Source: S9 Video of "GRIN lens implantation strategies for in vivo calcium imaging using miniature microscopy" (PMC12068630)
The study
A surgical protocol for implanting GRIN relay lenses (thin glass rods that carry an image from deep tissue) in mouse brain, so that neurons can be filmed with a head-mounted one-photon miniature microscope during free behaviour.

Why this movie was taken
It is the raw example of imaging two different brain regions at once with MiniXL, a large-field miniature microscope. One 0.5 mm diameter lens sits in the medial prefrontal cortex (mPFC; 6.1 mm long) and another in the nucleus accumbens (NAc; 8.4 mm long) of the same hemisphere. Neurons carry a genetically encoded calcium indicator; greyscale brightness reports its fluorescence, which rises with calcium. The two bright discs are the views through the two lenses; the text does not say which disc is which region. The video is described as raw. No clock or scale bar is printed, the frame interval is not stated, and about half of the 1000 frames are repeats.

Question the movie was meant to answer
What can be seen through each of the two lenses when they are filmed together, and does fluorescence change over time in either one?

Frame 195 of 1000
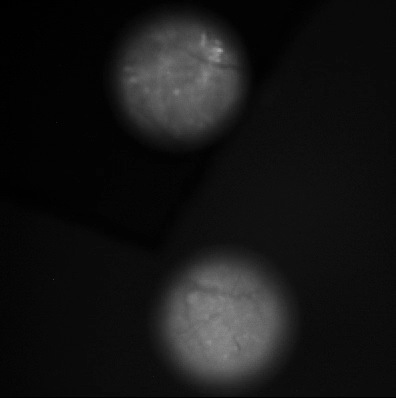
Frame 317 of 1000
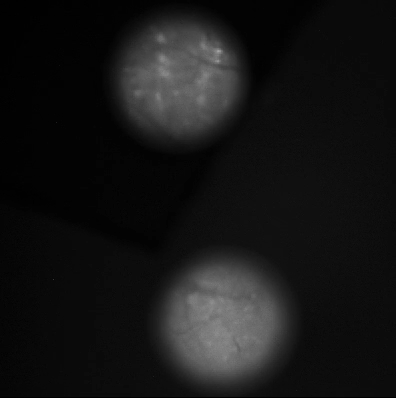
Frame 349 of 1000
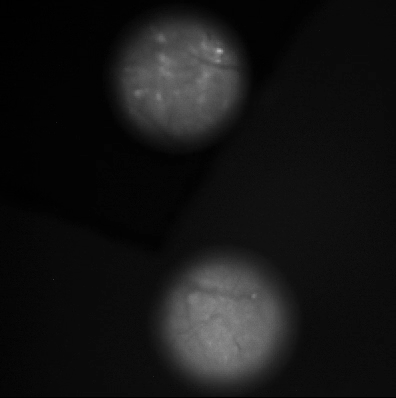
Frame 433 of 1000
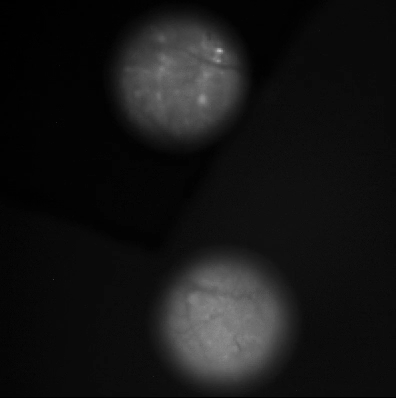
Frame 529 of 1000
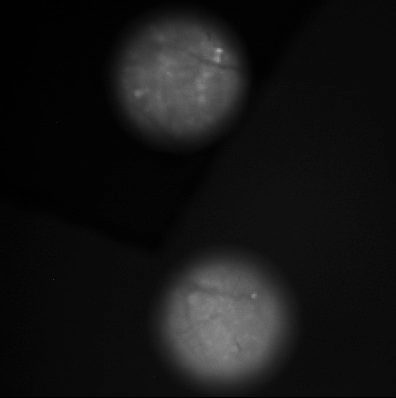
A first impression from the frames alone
The most prominent neuron in each region waxes and wanes on a similar slow cycle, and the spot-poor cell peaks just after the cluster cell's troughs. The notes give cluster-cell peaks near 229, 400, 640 and 815 and troughs near 317, 529 and 731. The spot-poor cell peaks near 343, 553, 783 and, weakly, 963. Each of its first three peaks therefore follows a trough by about 26, 24 and 52 frames, and all four follow a cluster-cell peak by about 114 to 153 frames. The sheets agree broadly: the spot-poor cell is plain at 343-349, 514-599 and 793-799. If this held up, it could mean opposed activity across two connected regions, or a shared behavioural rhythm that excites one cell and quiets the other. Three or four cycles, and two cells chosen because they are the brightest, make chance a serious explanation. A slow focus oscillation acting on both lenses is another.

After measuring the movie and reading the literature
Slow waves in two neurons, link unproven
A bright prefrontal neuron and a bright accumbens neuron filmed together each glow in slow waves, and three accumbens peaks do follow three prefrontal dips, but which cell starts first changes from wave to wave, so this one short film does not show that the two are linked or opposed.

The first reader saw that the brightest neuron in each lens view waxes and wanes slowly, and that the one in the spot-poor view peaks just after dips of the other. Figure 6F settles the regions: the spot-rich disc is prefrontal cortex, the other nucleus accumbens.

What was seen is there. The prefrontal cell dips near frames 311, 533 and 737, and the accumbens cell peaks at 343, 551 and 783, so three of three large accumbens peaks follow a dip, by 18 to 46 frames. Both signals are nearly fifty times the noise. Vessel sharpness hardly follows either cell, so slow defocus is a poor explanation.

A fixed alternation is not supported. Each prefrontal dip is where a new event starts on the decay of the last, so at those moments both cells are rising. The accumbens events begin 10 frames before, 49 before and 17 after the prefrontal ones. One of four prefrontal onsets has no clear accumbens wave, and the accumbens wave near 960 has no preceding dip.

Whether the two are linked at all cannot be decided here, and the tests disagree. Against chance: this pair has the most negative lagged correlation of 612 cross-region pairs under one detrending (r=-0.76); only 12 of 2970 pairs of prefrontal and accumbens cells from separate recordings are as negative; and only 2 of 99 unrelated multi-wave cells reproduce the peak-after-dip pattern. A time-shift test gives bounds of 0.007 to 0.03, at a lag chosen from the data. For chance: whole-record shuffles give 0.07 and 0.17, 5.0% of unrelated pairs match it if sign is ignored, and 81% of random sets of 612 unrelated pairs contain one as negative. Sideways image shift correlates oppositely with the two cells (+0.42, -0.45), and regressing out motion, sharpness and brightness weakens the relation to -0.57.

Slow repeated waves occur in a minority of cells in all four other movies opened, so two such cells in one film are expected. Two cells, a sign, a lag and a window were all free, and there are three waves. I therefore think chance most likely (about 75%), with shared drive or weak coupling at about 17%. That choice is a judgement, not a result.

The missing test is a longer film of both regions with behaviour; none of the four movies opened can stand in for it. Neither this paper nor its MiniXL companion (PMC12154187) gives mPFC-NAc timing in the parts read. "Not real" here refers to the proposed link, not to the waves.

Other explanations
1. Weak coupling or a shared behavioural drive (about 17%). For: tests a-f. Against: onset lags -10, -49, +17, one unmatched A onset and one unmatched B wave, whole-record p values. No behaviour trace or longer PFC-NAc film is available, so the decisive test could not be run.
2. Lateral image motion (about 6% as an important contributor). For: upper-disc dx correlates +0.42 with A and -0.45 with B; joint regression of motion, sharpness and brightness weakens the trough from -0.76 to -0.57 and leaves 71% of A's and 47% of B's variance. Against: largest single-frame shift is about 1.5 px, the trough survives, and B's spot rises and falls in place.
3. Focus oscillation (about 2%). Against: vessel sharpness correlates with A by 0.19 or less and with B by 0.25 or less in size, in any window. B's neighbours do not follow it (-0.22 to 0.11); A's neighbours are mixed (-0.50 to 0.48), so A partly shares activity or scattered light with them.
4. Lamp changes: background outside the discs varies by about 2%, too small.

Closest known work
Nearest: PMC12154187 (MiniXL, Sci Adv 2025; opened). Same: one MiniXL, the same 0.5 mm mPFC and NAc lenses, GCaMP6f, example traces (Fig 5). Different: it gives left-right mPFC correlation but, in the passages read, no mPFC-NAc pair lag. What would be left as new is only the timing of one cell pair over three waves, which is not established.
PMC11398661 (truncated time-shift test, PLoS Biol 2024; opened): why autocorrelated series can look related; I used its test. Not about these regions.
PMC10824555 (TINIscope, 2023; opened): multi-region assemblies of synchronous events; no slow opposed mPFC-NAc pair in the passages read.
PMC13451018 (mPFC-BLA and mPFC-NAc pathways; abstract only): mPFC cells by projection.

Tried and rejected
Focus, motion and brightness as the whole cause: regressed out, trough weakened to -0.57 but stayed.
Constant lag: onset fits reject it.
My own earlier draft used the best |r| of unrelated pairs, which is dominated by positive matches; redone for negative matches only, where the case for chance is weaker (81% rather than 100% of random sets).
Rigid shift of B's three peaks: 3.5% of positions put all three within 52 frames after a trough, but 23% give some consistent phase.
Power: planted inverted lagged copies give median |r| 0.96; that is an easy case, so weak coupling could be missed.
A script failed on syntax and was rerun.

